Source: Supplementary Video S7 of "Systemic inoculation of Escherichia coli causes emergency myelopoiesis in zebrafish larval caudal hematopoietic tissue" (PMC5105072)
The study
The authors inject non-pathogenic E. coli into the bloodstream of 2-day-old zebrafish and examine how phagocytes and blood progenitors in the caudal hematopoietic tissue (CHT, a transient blood-forming site in the tail) respond, and what the transcription factor Pu.1 does in this.

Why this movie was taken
It is the Pu.1-deficient case, with a wild-type counterpart in another video. The fish is a pu.1 G242D/G242D (hypomorphic) mutant carrying Tg(lyz:eGFP), injected with E. coli (5–10 × 10³ cfu). Green: lyz-GFP+ neutrophils. Red: Dsred-labelled E. coli. Macrophages carry no label. Single confocal panel (20x objective) of the CHT, with a grey transmitted-light-like background. The authors' marks: star, lyz-GFP+ neutrophil; arrowhead, bacteria; cross-shaped star, a large E. coli focus. Imaging runs from about 6 to 19 h after injection, about one image every 5 min; the printed clock (apparently h:min) runs from 00:00 to 12:44. Scale bar 20 µm.

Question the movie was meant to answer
How do neutrophils and bacteria in the CHT behave over these hours when Pu.1 function is reduced?

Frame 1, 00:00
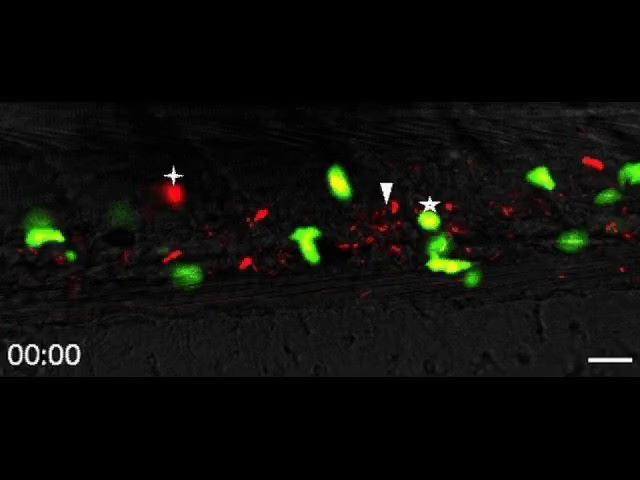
The caudal hematopoietic tissue is a niche of vessels and stroma in the ventral tail, where blood stem and progenitor cells lodge and expand beside slow venous flow. In other zebrafish work, macrophages along these vessels take up most blood-borne bacteria, while neutrophils engulf poorly from fluid and better from surfaces. Pu.1 drives progenitors toward myeloid fates, so this hypomorph tests whether weakened Pu.1 function still allows the phagocytes to contain E. coli.

About 6 h after injection, the infection is not cleared. Dsred bacteria persist as many small specks among the tissue's cells, densest mid-region near the arrowhead. Several compact, elongated deposits reach about 10 µm, too long for one ordinary bacterium, so they are probably aggregates, filaments or bacteria packed inside cells. The large focus lies dorsally, away from most neutrophils. Unlabelled macrophages may hold some of the specks, which this movie cannot show.

The mutant still makes lyz-expressing neutrophils: a dozen or so are present, some rounded, others elongated or lobed as if crawling. Their brightness varies with focal depth and perhaps maturity. Some lie beside bacteria, but a single image cannot prove uptake, and the mixed signal within bright cells could be bleed-through.

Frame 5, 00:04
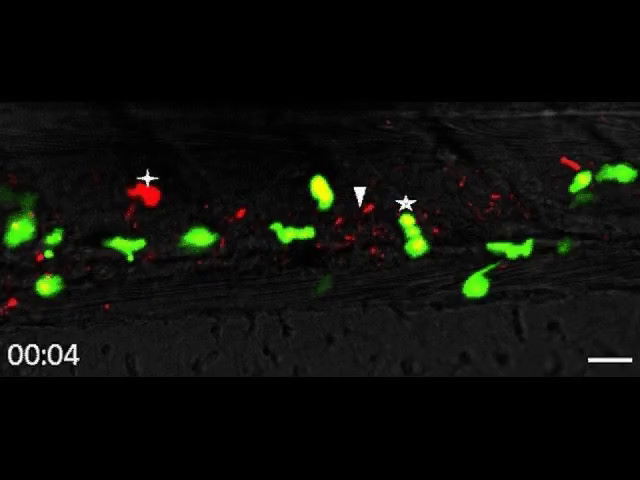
Pu.1-hypomorphic neutrophils are motile, and within about four minutes they have changed shape and rearranged in the CHT. The whole tissue has slid by roughly 10 µm, probably from growth or drift, so only movement relative to the bacteria counts. By that measure, the neutrophil beside the arrowhead's bacterial field stays but re-extends along a new axis, and the starred cell now forms a lobed column with its neighbour. The elongated cell below them has left its place. Further along, a rounded neutrophil trails or extends a thin process over 10 µm long, as a crawling cell does. Imaging gaps prevent firm matching of individual cells.

The bacteria near the arrowhead stay put, consistent with being attached or held inside unlabelled cells, and none is visibly engulfed by a neutrophil. The large E. coli focus looks broader and lobed, but this is too fast for growth alone; a change of focal plane or carriage by a macrophage could explain it. No neutrophil has reached it.

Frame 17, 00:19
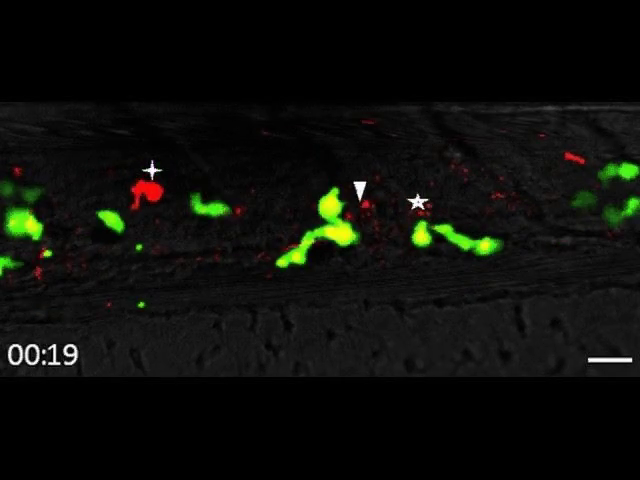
The neutrophils are patrolling actively and crowding against the bacterial field, so reduced Pu.1 has not abolished their motility. Neutrophils beside the arrowhead stretch along the tail axis, line up by 00:14 into a chain almost 50 µm long, then form a branched cluster by 00:19. If the cells are matched correctly, they move at a few µm per minute. Shared vessel walls or stromal tracks could guide them; attractants from bacteria or from other neutrophils are also possible. The starred cell rounds up and stays while neighbours stretch and shift beyond it.

Contact does not mean clearance: a neutrophil lying against the rod-like deposit at 00:04 has moved off by 00:09, and the rod remains. The large focus also holds its place and compact body, though its side process changes. That fits an anchored aggregate or a loaded, unlabelled macrophage. A faint lyz-GFP+ cell overlaps its edge at 00:14, probably at another depth, and is gone by 00:19. Small lyz-GFP+ particles may be neutrophil fragments.

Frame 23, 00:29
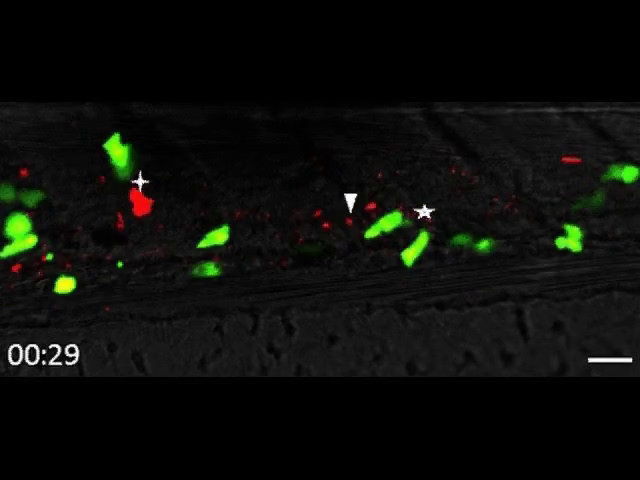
Neutrophils now reach the large E. coli focus, but this first encounter leaves it in place. By 00:24 one lies against the focus, overlapping it in projection, with a second close by. By 00:29 the nearest lyz-GFP+ cell is about 20 µm farther dorsally, probably one of those two. The focus keeps its compact body but has lost its side process, and a separate bacterial deposit lies ventral to it. The process may have broken off, been pulled back by an unlabelled host cell, or left the focal plane. A neutrophil may have taken some bacteria, but none are clearly visible inside one.

The cluster beside the arrowhead was transient. It separates into distinct cells by 00:24 and is gone from that spot by 00:29, leaving bacteria there. The starred neutrophil, rounded until then, stretches out alongside another elongated cell. This suggests brief probing rather than stable swarming, although some cells may simply have changed depth.

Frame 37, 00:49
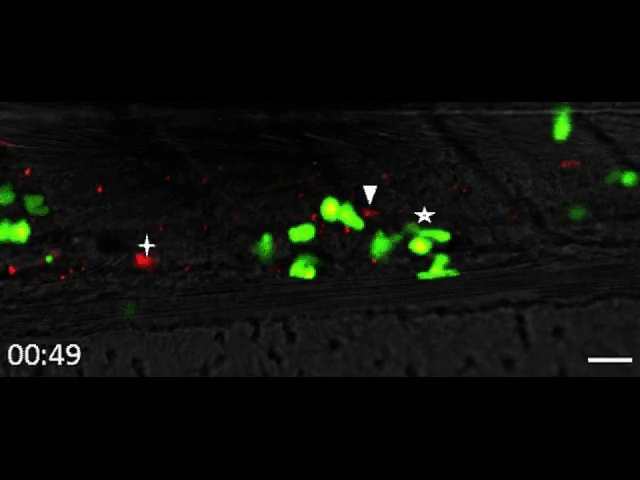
The large E. coli focus is mobile, which corrects my earlier view that it was anchored. It travels about 25 µm ventrally relative to the nearly stationary bacteria by the arrowhead, fastest from 00:29 to 00:34 (roughly 3 µm/min), then slows and settles by 00:44. No neutrophil overlaps it along the way. The pace suits transport inside an unlabelled macrophage, though a loose aggregate slipping along a vessel cannot be excluded. Its fading from 00:44 is not evidence of killing, because the distant rod fades too, suggesting a shift in focal plane.

Neutrophils do not follow the focus. Instead they gather again mid-tissue: one rounded cell sits among the arrowhead's bacteria at 00:44, and about eight lie between there and the star by 00:49. Recruitment therefore seems to recur, perhaps through signals from bacteria or other neutrophils. The starred neutrophil rounds up by 00:39 with a mixed-signal core, which could be ingested bacteria or bleed-through. Some bacteria persist beside the group.

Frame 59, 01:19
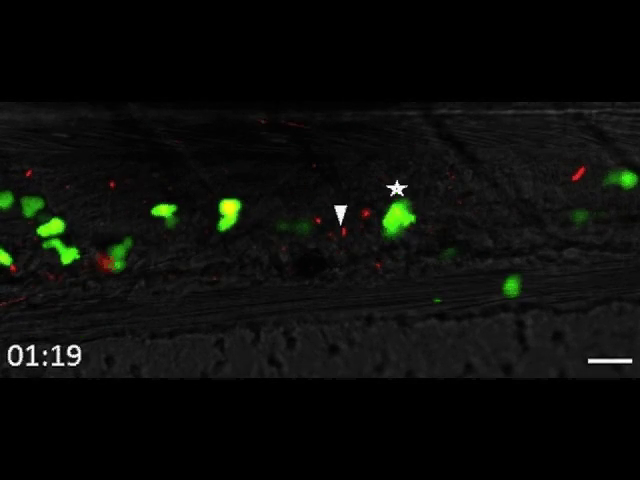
The mid-tissue neutrophil gathering dissolves within about five minutes, so it was another transient swarm. Only the starred group stays near the arrowhead, reduced to one lobed cell or merged pair, about 15 µm from bacteria that persist nearby without visible uptake. Signals that gathered the cells may have faded, or competing cues drew them off.

The large focus keeps moving, nearly 20 µm along the tail axis by 01:19, and is blurred. Neutrophils pass near it from 01:04, and by 01:19 one touches or overlaps it, with several others nearby. This is closer engagement than before, but transfer or killing is not shown. An unlabelled macrophage may still carry the focus.

The rod-like deposit pivots by 01:14, so it is not rigidly fixed. Some dimmer lyz-GFP+ cells barely move throughout, so motility differs between cells, perhaps with maturity or activation. The starred cell's mixed-signal core comes and goes, which weakens the case for ingested bacteria there.

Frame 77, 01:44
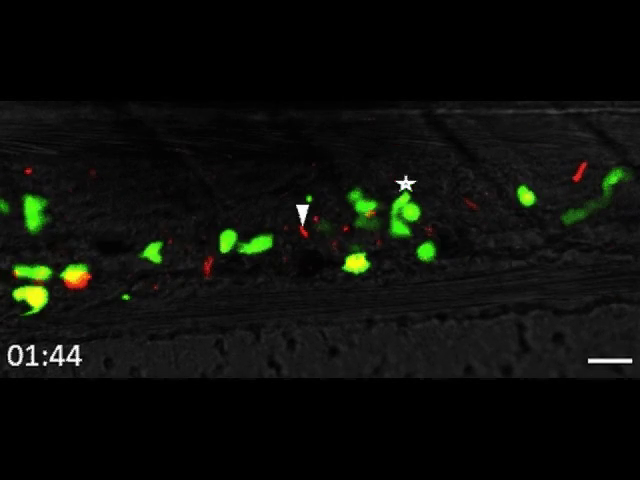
Neutrophils now engage the large E. coli focus persistently, their closest interaction with it so far. The cell overlapping it at 01:19 is gone by 01:24, but a lobed lyz-GFP+ cell or pair abuts it at 01:29. From 01:34 through 01:44 a bright neutrophil overlaps one face while the focus keeps most of its bulk. Contact and perhaps partial uptake are plausible, but overlap in depth or an unlabelled macrophage beneath could look the same. The mixed signal cannot settle it, because a neighbouring neutrophil with no obvious deposit also shows it. The focus shifts about 10 µm up to 01:34, then stops. Its brightening is probably refocusing, not growth.

Near the arrowhead, neutrophils regather. If matched correctly, one crosses the bacterial field at 2–3 µm/min, extending a long process toward bacteria at 01:34, and reaches the starred group by 01:39. That group now resolves into several cells, supporting a merged cluster at 01:19. Bacteria remain among them, so recruitment again brings no visible clearance.

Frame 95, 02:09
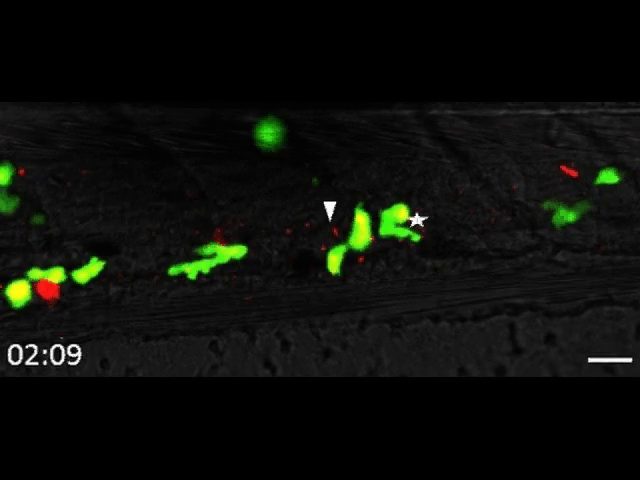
Neutrophils keep swarming around the large E. coli focus without dismantling it. The focus stands almost bare at 01:49, so the overlap at 01:44 was contact or superposition, not lasting engulfment of the whole mass. Neighbouring neutrophils cluster beside it, at 02:04 one curves around its ventral side, and by 02:09 they have separated, leaving it compact and about as large. The focus also moves about 10 µm along the tail axis. Local attractants probably hold the neutrophils nearby, while its size may prevent single-cell uptake.

Near the arrowhead, neutrophils repeatedly probe one stationary deposit: they touch it, leave it exposed at 01:54, return, and by 02:09 one covers its position. Uptake is possible but unproven, as other cells covered it and left. A rounded starred cell and its angular partner hold together until 02:04, when another neutrophil arrives beside bacteria and joins them by 02:09. Closer to the focus, one neutrophil, or a merged pair, elongates to about 35 µm beside a bacterial patch that persists.

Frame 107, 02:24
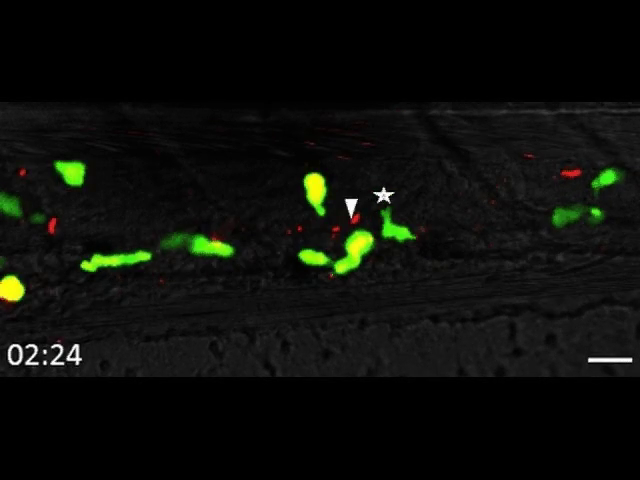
A neutrophil now superimposes on the large E. coli focus as the swarm around it breaks up. At 02:14 the focus still stands beside a bright rounded neutrophil. By 02:19 that cell covers it, leaving only a Dsred rim, and by 02:24 little bacterial signal shows outside the cell. Engulfment is possible, but cell and focus are similar in size (about 12 µm) and the cell barely swells, so overlap in depth or movement of the focus out of view is at least as likely. Two companions leave, crawling away in line at up to about 3 µm/min.

Elsewhere contact is fleeting. A dorsal neutrophil passes over a bacterial speck, shows mixed signal at 02:14, trails it at 02:19, then leaves it behind, so that signal reflected contact, not lasting uptake. Near the arrowhead, the deposit covered at 02:09 reappears by 02:14 and remains after neutrophils crowd beside it and partly disperse. Faint bacterial streaks visible at single times may be bacteria moving in flow.

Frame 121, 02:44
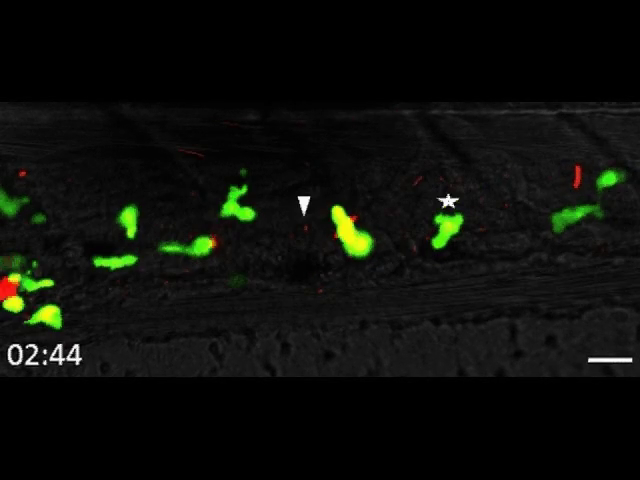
The mutant neutrophils re-form a swarm at the large E. coli focus, and the focus re-emerges beside the cell covering it, so the 02:24 superposition was not lasting engulfment of the mass. Dsred signal widens from 02:29, and by 02:44 several neutrophils surround the exposed focus, partly out of view. One probable recruit, from a loose group that breaks up after 02:29, crawls toward it at about 2 µm/min, consistent with local attractant signalling.

A smaller V-shaped deposit appears near the focus at 02:29, but by 02:34 a rounded neutrophil occupies its place. The deposit does not reappear when that cell shifts, making this a better candidate for uptake, though the deposit may have moved away or changed depth.

Near the arrowhead, neutrophils cluster at 02:29, then separate. One stays rounded until 02:39; by 02:44 it stretches over the deposit or a second cell joins it, yet bacterial signal remains at its margins. The starred neutrophil moves off, while the distant rod pivots beside slow, dim neutrophils without visible capture.

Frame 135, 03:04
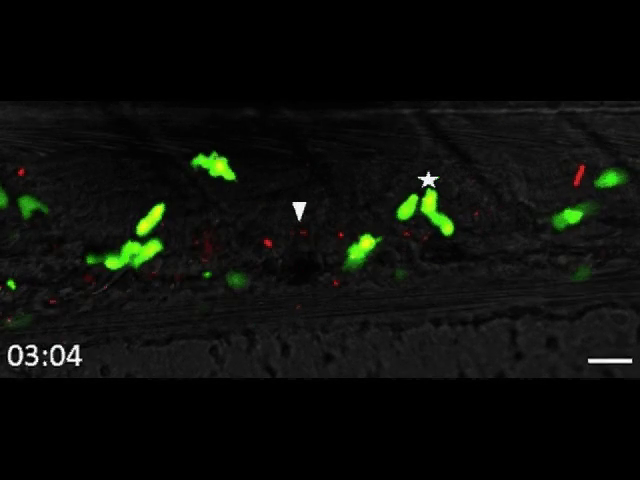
The neutrophil swarm breaks up as the large E. coli focus leaves view, so its disappearance is not evidence of clearance. The focus slips about 10 µm along the tail axis past a nearly stationary bacterial speck, and only its edge shows at 02:54. Transport by an unlabelled macrophage remains possible. One neutrophil, if matched correctly, crawls away from it at about 2 µm/min and joins others by 02:59. They form a chain, then a tight group by 03:04, perhaps drawn by one another or by nearby bacteria.

Near the arrowhead, the long body at 02:44 separates by 02:49 into a rounded and an angular cell, so a second neutrophil had probably joined there. A compact bacterial deposit appears beside the rounded cell at 02:59. By 03:04 only one neutrophil remains near this spot, bacteria are exposed around it, and a second cell has joined the starred one. Another neutrophil retreats from a bacterial patch that persists faintly, again contact without visible clearance.

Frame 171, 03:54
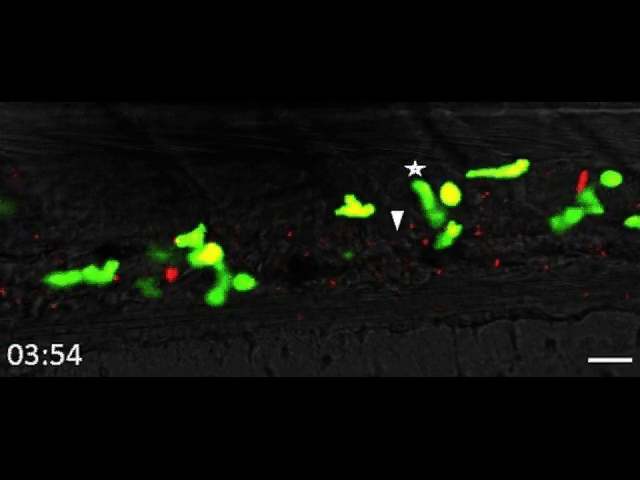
The mutant neutrophils converge on bacteria at several sites, with no visible net clearance. A compact Dsred deposit about 6 µm across appears fully formed at 03:29, too abruptly for growth in place. It was probably carried in, perhaps inside an unlabelled macrophage, or came into focus. It may or may not derive from the lost large focus. Different neutrophils lie beside it at 03:34 and 03:44, yet it remains exposed and similar in size at 03:54, with a branched neutrophil group alongside.

A nearby bacterial patch survives the same treatment. It is diffuse when one neutrophil touches it at 03:29, a bright cell covers its position at 03:44, and at 03:49 it stands out again, now compact and brighter, against a rounded neutrophil. The covering was therefore overlap or brief contact, not lasting uptake; the sharpening could be refocusing or bacteria gathering. By 03:54 the neutrophil group hides it again.

The starred neutrophil holds its place while others gather around it. At the distant rod, a neutrophil stays against one end from 03:19, again without engulfing it; adhesion without uptake, perhaps because the rod is long. Scattered bacteria look more widespread from 03:44, through spread, growth or refocusing.

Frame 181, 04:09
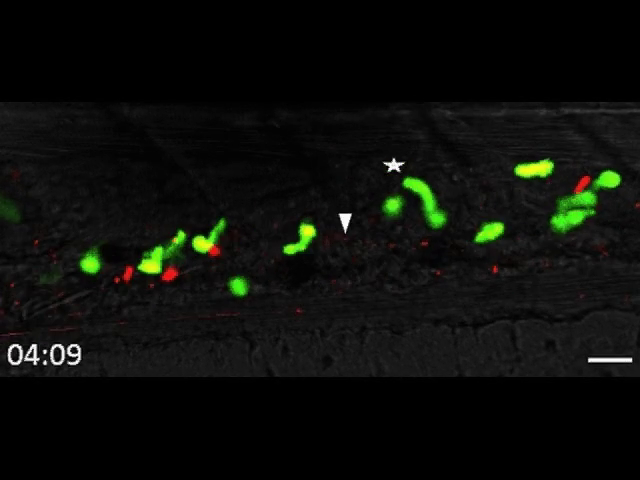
Neutrophil contact again ends without lasting removal, as the bacterial patch is hidden and exposed once more. The branched neutrophil group breaks up by 03:59, exposing the patch at one cell's edge. A bright neutrophil covers it at 04:04, and by 04:09 the patch stands in the same place against a neutrophil with a long process. Partial uptake remains possible.

The compact deposit also persists as successive neutrophils pass beside it. A third deposit, about 6 µm long, appears nearby at 04:09, close to where a faint neutrophil lay at 04:04. It was probably uncovered, carried in or refocused, since growth would be slower.

The starred neutrophil forms a chain with a neighbour, about 40 µm long at 04:04, then they separate. A dorsal neutrophil shortens as its trailing end catches up with its front, as in crawling. Thin Dsred streaks along the ventral tissue at 04:09 may be bacteria still circulating.

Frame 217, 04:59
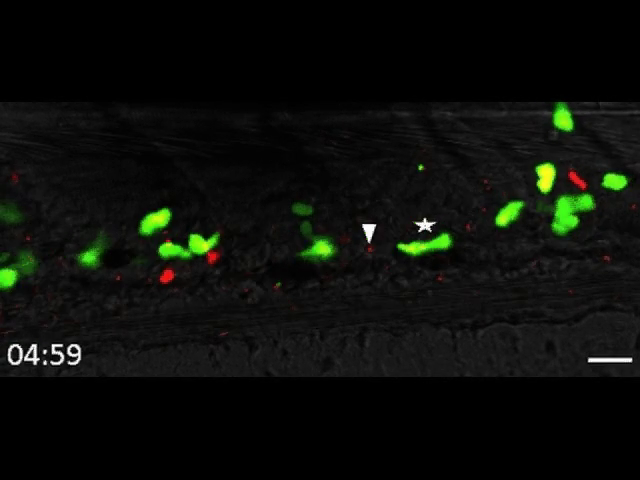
Neutrophils swarm repeatedly at one bacterial patch without removing it, so the defect here looks less like failed recruitment than failed uptake or killing, although without the wild type that link to Pu.1 is a guess. At least three bright neutrophils ring the patch at 04:24, with a fourth extending away. Two leave by 04:34, others crowd it at 04:39, and at 04:59 it stands in place at about the same size. The nearby compact deposit also persists; its mixed signal at 04:34, when a faint neutrophil overlaps it, is lost by 04:39. The third deposit shifts about 15 µm by 04:14, if matched correctly, then leaves view, perhaps carried by an unlabelled macrophage.

The starred neutrophil holds its elongated shape until 04:34, then withdraws its dorsal end, bends and crawls ventrally. By 04:59 it lies within about 15 µm of the arrowhead's bacterium, without contact.

The distant rod turns steadily in one direction while its neighbours change shape, suggesting a loosely held filament or chain being pushed, or host-cell handling.

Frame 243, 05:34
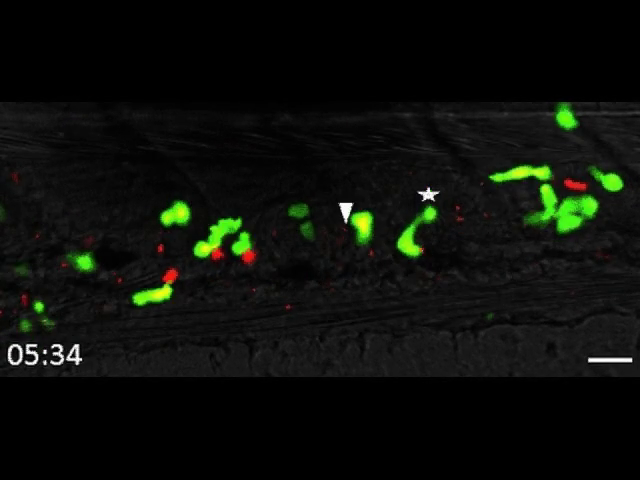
Neutrophils keep reaching bacteria, and contact now lasts longer without clearing them. One neutrophil, apparently the same, stays against the swarmed patch throughout, overlaps it further at 05:29, and leaves most of it exposed at 05:34. A second deposit beside it, visible fully formed from 05:04, was probably uncovered or carried in. Neutrophils leave it and return. The compact deposit stands bare until an elongated neutrophil touches it tip-first at 05:34.

By 05:14 another neutrophil crawls in among the arrowhead's bacteria and stays, while specks persist nearby; the arrowhead switches between specks, so its shifts are not bacterial movement. The starred neutrophil keeps its body in place and sends a thin process dorsally, about 20 µm long and knobbed by 05:34. This may be surface probing or squeezing through a gap.

A rounded dorsal neutrophil passes at 05:14 with a strongly mixed core, possibly ingested bacteria, but bleed-through remains possible. The distant rod keeps pivoting, uncaptured.

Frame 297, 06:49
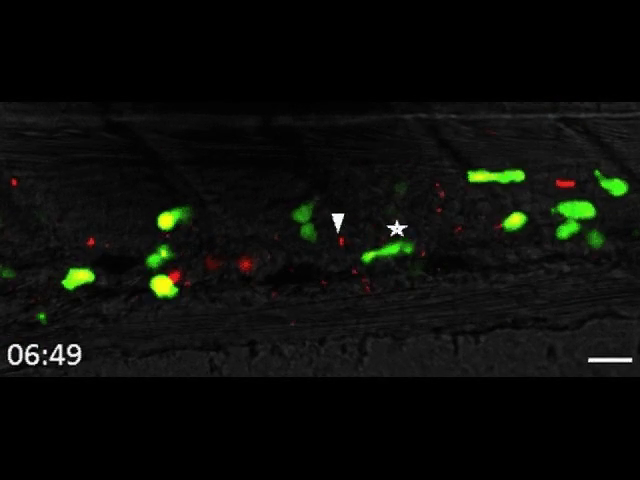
The swarm around the three bacterial deposits disperses, and from 05:59 to 06:29 the deposits stand exposed at about the same size, with only glancing neutrophil contact. Recruitment therefore lapses while bacteria remain, perhaps because swarm signals between neutrophils decay or the deposits attract only weakly. At 05:44 one neutrophil still overlaps the swarmed patch with a mixed core, but by 05:59 all three deposits are exposed, so that was not lasting uptake. A dim neutrophil abuts the compact deposit at 06:04 and leaves it by 06:09. Closer contact then resumes: a long neutrophil passes over one deposit at 06:34, which reappears by the next image, and a rounded neutrophil partly covers the compact deposit at 06:49. The swarmed patch has faded and its neighbour has blurred, so defocus is likelier than killing.

The starred neutrophil withdraws its dorsal process, turns along the tail axis, meets a bright neutrophil at 06:24–06:34, then appears alone. Bacterial specks persist near the arrowhead with no neutrophil among them. Beyond the distant rod, a rounded lyz-GFP+ cell enters at 06:24–06:29 with Dsred signal stronger than its GFP in places, more than bleed-through explains, so it may carry bacteria; it dims by 06:34 and is gone.

The distant rod, about 10 µm long, ends its slow one-way turn around 06:04 and then rocks back and forth over some 30°, as if loosely tethered.

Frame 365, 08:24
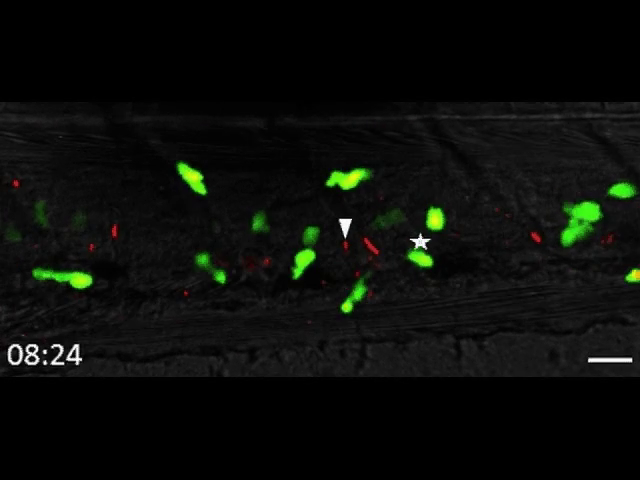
The persistent bacterial deposits finally lose their neutrophils and then their signal. The cell covering the compact deposit leaves by 06:54, and all three deposits dim and blur, the compact one abruptly at about 07:04, until only faint traces remain at 08:24, with no sustained swarm. Killing by unlabelled macrophages, dispersal or loss of focus are all possible; general bleaching is unlikely, because other bacteria stay bright.

Bacteria also move between sites. An elongated Dsred body, about 10 µm long, appears beside the starred neutrophil at 06:54, lies against it for about 5 min and is gone by 07:09, leaving no clear signal in that cell, so it probably passed by. The distant rod is straight until 07:54, bends at 07:59, thins against the neighbouring neutrophil at 08:04, shrinks to a clump on that cell's edge by 08:09 and is gone by 08:14. This is a better candidate for capture than earlier contacts, but the neutrophil shows no Dsred afterwards, so breakage, detachment or tilting remain possible. A similar rod appears near the arrowhead at 08:14, perhaps the same one or another filament.

One dorsal neutrophil crawls steadily along the tail, averaging about 0.8 µm/min if matched correctly, while the starred cell repeatedly extends and shortens beside a new neighbour.

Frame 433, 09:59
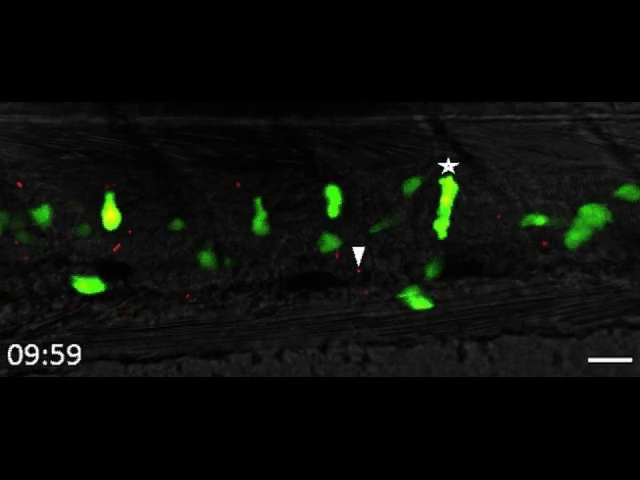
Bacteria still move through the CHT while neutrophils touch individual rods without removing them. At 08:39 a Dsred mass about 8 µm across abuts a dim neutrophil, but both neighbouring frames lack it; a blurred ventral body shifts position between 09:19 and 09:24, then is gone. These were probably passing aggregates or loaded, unlabelled macrophages. A thin dorsal streak at 08:39 suggests a bacterium swept along in flow, so some may still circulate.

A neutrophil meets a rod at 08:54, then stretches into a dumbbell and returns beside it at 09:39. The rod persists at 09:59, when the teardrop-shaped cell shows a mixed core, so that core is not this rod; the core follows the cell's GFP brightness, as bleed-through would. Near the arrowhead, a dim neutrophil also touches bacteria without clearing them all.

If matched correctly, the starred cell moves about 15 µm dorsally by 08:54, then remains stretched dorsoventrally, perhaps along a vessel wall. Bright bacteria become scarcer: the arrowhead's rod is gone by 08:39, and a second, shorter rod beside the distant neutrophil group shrinks to a speck, through killing, dispersal or tilting.

Dim, nearly stationary lyz-GFP+ cells begin to show, about 8 per image against about 4 before, several brightening gradually in place. They may be maturing neutrophils switching on lyz, or deeper cells coming into focus.

